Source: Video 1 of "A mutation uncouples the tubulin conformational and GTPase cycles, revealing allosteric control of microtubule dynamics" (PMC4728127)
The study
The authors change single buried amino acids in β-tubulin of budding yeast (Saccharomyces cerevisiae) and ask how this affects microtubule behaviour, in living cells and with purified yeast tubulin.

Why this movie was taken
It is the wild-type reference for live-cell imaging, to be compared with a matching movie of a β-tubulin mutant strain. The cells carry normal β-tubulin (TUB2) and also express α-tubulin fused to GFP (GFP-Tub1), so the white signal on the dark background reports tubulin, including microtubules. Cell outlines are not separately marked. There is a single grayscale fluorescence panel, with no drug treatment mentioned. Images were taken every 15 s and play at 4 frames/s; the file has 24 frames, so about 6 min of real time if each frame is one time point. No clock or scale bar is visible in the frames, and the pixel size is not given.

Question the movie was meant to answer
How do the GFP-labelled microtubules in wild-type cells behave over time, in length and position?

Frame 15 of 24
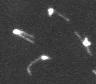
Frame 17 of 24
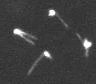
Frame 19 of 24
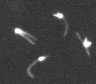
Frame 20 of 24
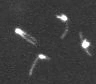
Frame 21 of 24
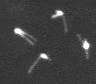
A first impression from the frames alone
The microtubule tip glides steadily along an arc before its focus follows, with a delay of a few frames. Seen: from frame 15 to 20 the tip advances in the same direction at every step, by roughly similar distances read from the contact sheets. It covers about one fibre length in 75 s while the fibre keeps a similar contour length. The GFP-Tub1 focus hardly moves in frames 15-17, then shifts toward the tip in frames 18, 19 and 20. The V's focus stays put, so whole-field drift cannot explain it. The notes called frames 15-17 simple pivoting, but they look like the first part of the same run. Inference: a cortical motor such as dynein may slide the microtubule side along the cortex, first taking up slack by swinging and bending it, then towing the pole body and nucleus. Steady progress argues against random thermal pivoting.

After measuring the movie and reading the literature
Microtubule pivots, slides along an arc, springs back
In one yeast cell a microtubule of steady length first swings about its base, then moves lengthwise along a curved path taking its bright base (the spindle-pole region) with it, and then springs back; the cell is probably from the mutant strain, because the paper's two videos appear to have been swapped.

What drives the motion cannot be tested here: there is no cortex, pole-body or motor marker and no deletion strain. What can be tested is the motion itself, in one event in one of four arrays.

Budding yeast position the nucleus by gripping microtubules at the cell cortex. The first reader saw the upper cell's microtubule glide along an arc in frames 15-20, with its bright base following late. The pixels confirm this. The tip advances in one direction for five steps, 2.8 um in 75 s, at a nearly constant fibre length. The base moves about 1 px per frame until frame 17, then 3.4, 4.7 and 4.5 px; V-cell and right-cell foci stay quiet.

The delay reflects two different movements. In 15-17 a straight fibre swings about its base. In 17-20 it bends and moves mainly along itself; in the last two of those three steps it lies within 0.35 px of its previous path. At frame 21 both tip and base jump back and the fibre straightens, which the first reader did not describe.

Several results limit this. Over the movie, tip and base speeds correlate best with no lag, and the directional run is not rare after shuffling (33%). Three other large base shifts, one in this cell and two in the bottom cell, fail the same-path test (0 of 3). The bottom fibre also varies in measured length.

The best account is a sweep, then lateral cortical capture and pulling, probably by dynein, then release. Rotation of the nucleus or cell fits part of the geometry but not the bending or the unequal turning of body and fibre; it is not excluded. Kar9-myosin transport or thermal motion could explain the sweep.

The more useful finding is a labelling problem. Figure 1B's T238A panel matches the end of Video 1 and its wild-type panel the end of Video 2. By one method, fibre length varies by 4-10% in three Video 1 cells and 19-25% in two Video 2 cells, whereas the text calls the mutant static. The videos appear to be interchanged, so this event probably comes from the hyperstable mutant. In the apparent wild type, 0 of 2 cells show base steps above 2.6 px.

The paper does not discuss sliding or pivoting. Dynein sliding (PMC6080947) and Kar9 pivoting (PMC3983083) are well documented, and a 2017 paper on dynein and track stability could not be opened. This is one more instance of known behaviour, probably on an unusually stable microtubule.

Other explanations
1) Nuclear or whole-cell rotation in projection (about 20-25%). For: 17-20 fits a rotation centred near (50-56, 27-32), close to the fitted arc centre, as sliding round a circle also would. Against: straight-to-bent at 17-18, straightening at 20-21, bright body turns 13 deg while the fibre turns about 37 deg in 18-20. Not excluded without an outline.
2) Kar9-Myo2 towing of the tip along actin (about 10-15% for 17-20, about 50% for the pivot 15-17; Kar9 dominates pivoting in PMC3983083). Untested.
3) Thermal pivoting. Not excluded for 15-17 (shuffle 33%); poor for 17-20, where the focus moves 12.6 px and the last two steps follow the fibre's own path.
4) Growth-driven pushing/buckling. Against: length constant, focus moves toward the tip.
5) Drift, frame repeats, focus loss. Against: quiet V and right-cell foci, every frame differs, fibre visible throughout.

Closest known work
Nearest: PMC6080947 (opened, passages): dynein- and Num1-dependent lateral sliding of astral microtubules along the bud cortex, towing the spindle; credited to Adames & Cooper 2000 and Yeh 2000. Same: lateral sliding with the pole towed. Differs: markers, identified bud, mostly kar9-delta; not T238A. Left as new: at most one example in a probably T238A cell, with recoil.
PMC3983083 (opened, passages): Kar9-driven pivoting as a search for cortical anchors before dynein pulls; matches the pivot-then-pull order. No tubulin mutant.
PMC5732302 (opened, passages): dynein-mediated spindle movements with GFP-Tub1; single-motor speeds.
PMC2958848 (opened, passages): less dynamic tub2-S172A with inhibited nuclear oscillations and partly altered dynein and Kar9 pathways; goes against expecting strong pulling in a stable-microtubule mutant.
PMC6361202 (opened, passages): tub2-F265L, spindle misorientation; no matching sliding passage found.
PMC5496616 (Estrem 2017, 'Dynein is regulated by the stability of its microtubule track'): seen only as a citation, not available; may already cover stabilised microtubules.

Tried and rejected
- Single motor run from frame 15: replaced by pivot then slide.
- Constant tip-to-focus lag: rejected, best correlation at lag 0.
- Directional persistence as proof of a motor: rejected, shuffle 33%.
- Strict sliding in the other base shifts: not found, 0 of 3. My first draft called these similar events repeats of the same pull; they share only the base shift toward the tip.
- Constant length in all Video 1 cells: the bottom fibre measured 2.1-3.6 um by path (CV 0.125), shortest at frames 5-6, so it is not fully static in projection.
- Cell wall from all tip positions: meaningless 77 px circle; cell outline from background: not visible.
- High-threshold lengths failed for the top cell (threshold 20-28); lower thresholds used.

